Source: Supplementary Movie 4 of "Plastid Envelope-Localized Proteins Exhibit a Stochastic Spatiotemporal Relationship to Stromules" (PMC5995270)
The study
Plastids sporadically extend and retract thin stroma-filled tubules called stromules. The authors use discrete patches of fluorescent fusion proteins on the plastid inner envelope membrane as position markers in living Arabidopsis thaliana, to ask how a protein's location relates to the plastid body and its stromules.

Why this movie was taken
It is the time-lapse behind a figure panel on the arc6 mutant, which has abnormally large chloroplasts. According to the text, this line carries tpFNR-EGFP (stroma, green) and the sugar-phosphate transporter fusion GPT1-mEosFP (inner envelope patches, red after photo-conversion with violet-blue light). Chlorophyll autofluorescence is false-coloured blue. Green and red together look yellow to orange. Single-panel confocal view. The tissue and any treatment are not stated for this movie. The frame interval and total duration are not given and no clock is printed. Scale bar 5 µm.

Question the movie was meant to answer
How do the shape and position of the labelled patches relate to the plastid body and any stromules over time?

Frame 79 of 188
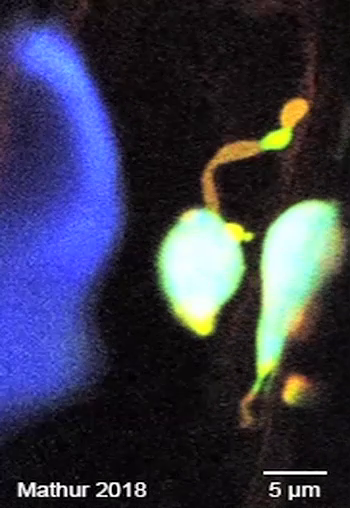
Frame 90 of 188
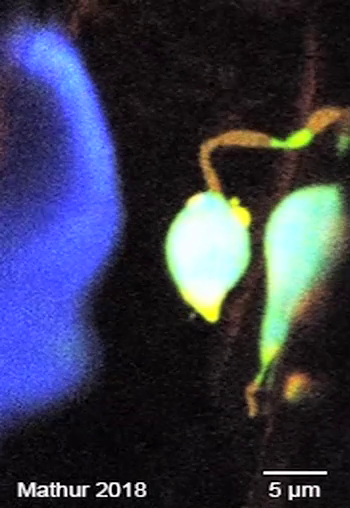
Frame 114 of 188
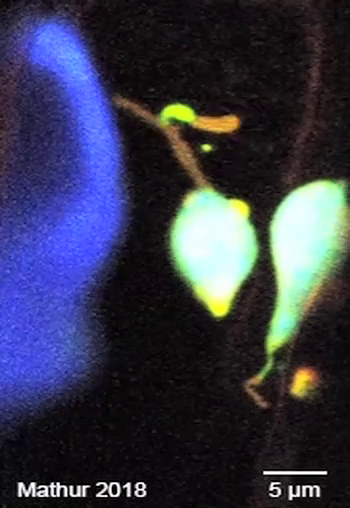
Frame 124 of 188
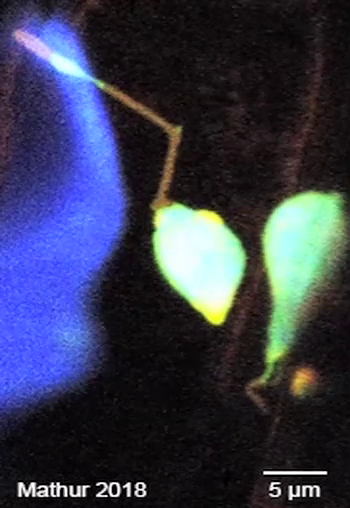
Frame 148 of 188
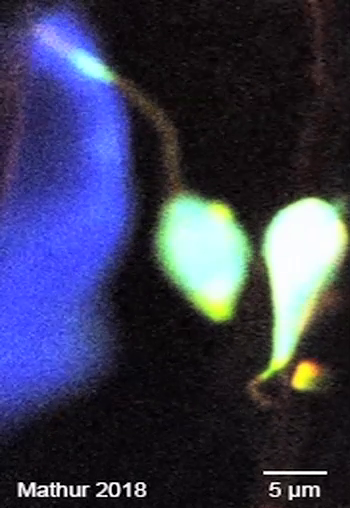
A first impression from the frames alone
A side spur takes over the stromule: the old distal arm passes through the fork and the whole tubule reverses direction. Seen: at 97-102 the FNR segment and GPT1 tip point toward the second plastid. By 107-114 a GPT1 spur grows from the corner the opposite way and the FNR segment is drawn to the fork. By 118 there is one tubule running toward the giant chloroplast, again ordered basal GPT1, FNR segment, GPT1 tip. Branching of stromules is known, and so is simple tip growth. A branch that consumes its parent arm and carries the segment order through a junction is a different mode of redirection. Inference: a second pull at the corner won a tug-of-war, and the membrane ran through the fork like rope over a pulley. An alternative is that the spur's own end became the new tip, the old tip merged back, and FNR stroma flowed into the spur. The sampled frames 114 and 118 alone do not separate these.

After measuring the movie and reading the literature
Plastid tubule swaps direction through a side branch
In one filmed event, a thin tube extending from a plastid grew a side branch pointing the other way; the old arm then appeared to slide along the new branch to its end and swing over, so the tube pointed in a new direction with its coloured segments in the same order.

The stromule really does reverse through a side branch, but this is one event in one plastid, and its mechanism cannot be tested here: there is no 3D view, no clock and no ER or cytoskeleton marker.

A stub appears at the corner of the bent tubule in frame 94, vanishes, returns in 106-107 and grows to about 6 µm by 111. For several frames the tubule is a Y: a stalk to the plastid, an orange GPT1 spur towards the giant chloroplast, and the old arm with its stroma-bright FNR segment and GPT1 tip. The FNR segment keeps similar integrated brightness through 116 and moves about 10 µm between 113 and 116, the old tip trailing. In 114 the arm joins near the fork, in 115 near the spur's end with a stub beyond, in 116 at the end. The original corner stays behind as a bend. In 117 the tip has swung ahead, and from 118 the order is again basal GPT1, FNR, tip. So the arm does not run through a fixed fork; its attachment appears to travel up the spur.

Sliding of a true three-way junction explains this best. The chief rival is a folded, unbranched tubule. A stalk doubled artificially reads 1.82-2.00 times its single signal; the spur reads 1.02-1.30 in 108-112, against folding. But 107 reads 1.60 (compatible with doubling), 113 reads 1.47, and the limb after the event is thinner than the stalk, so a fold of thin limbs survives. The last swing rests on one blurred step.

Sliding and swing were seen in 0 of 3 other movies. Of three forks followed there, one became a takeover, in Video 2, but with the old arm shortening towards the plastid body; two reverted.

The paper shows the fork and the outcome in Fig. 3E panels 7-10 and labels the branching, but omits the transfer frames and does not discuss them. It also regards the patches as over-expression artefacts, and stroma in the spur is not shown. Stromule branching has been linked to ER tubules and microtubule crossings, and tension-driven junction sliding is established in the ER. Key stromule-branching papers could not be opened, so absence from print is not established. I rate this a clear but modest case of known tubule mechanics, made readable by the colour segments.

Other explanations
(1) Hairpin: one unbranched tubule pulled sideways at its corner, the spur being two apposed limbs, with the tubule running round the spur's end. Explains order, side-by-side limbs and swing equally well. If limbs match the stalk, the spur should read about 1.8-2.0; it read 1.02-1.30 in 108-112, against. The readings of 107 and 113 lean its way, and thinner limbs would escape the test: the upper limb after the event is thinner than the stalk (0.62-0.88), so two such limbs would give roughly 1.2-1.8. About 27%.

(2) Old tip retracts and spur end becomes the new tip: against, both segments are trackable through 116. About 3%.

(3) Two crossing tubules that never joined: against, the spur grows from the corner in 106-111 and one tubule remains after 118. About 5%.

(4) Detachment and re-fusion of the old arm: no gap seen, but a thin neck is below resolution. About 5%. Passive drag of a tethered arm by streaming is a possible force under the best explanation, not a separate outcome.

(5) Splice or refocus: the jump is at 118, after the transfer. Could only affect the last swing.

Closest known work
Nearest opened: PMC5995270 (source), same event, start, fork and end shown. Left as new: the frames of the transfer, with the attachment moving along the spur and the order kept (1 event).

PMC11494354 (keyword passages): tension-driven junction sliding and retraction of new tubules in the mammalian ER. Same mechanics, other organelle.

PMC5815851 (keyword passages): kinked and branched stromules at crossings of two microtubules, branching and transfer between microtubules in a movie. Redirection by a second track; no sliding of an arm in the passages read.

PMC10726010 (keyword passages): cites work showing that stromules branch by aligning with ER tubules; no sliding in the passages read.

PMC8355327 and PMC4719081 (keyword passages): nothing comparable.

Not available: PMC3091094 and PMC3172846. Gunning 2005 (tensioning, anchoring, branching) known only by title from reference lists. Any of these may describe this behaviour.

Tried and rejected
Tip replacement rejected by tracking. Duplicate frames, and a splice as source of the transfer, rejected. Hairpin tested with an artificial doubling control: against it in 108-112, compatible in 107, ambiguous in 113; not excluded. Earlier hand profiles gave the same trend; the 115 profile was contaminated by the FNR segment and dropped. Total GPT1 cannot separate the models, since both conserve it. Intensity tracking is unusable after 117 over the chloroplast. Later side spurs in this movie (160-184) stay short and do not take over.

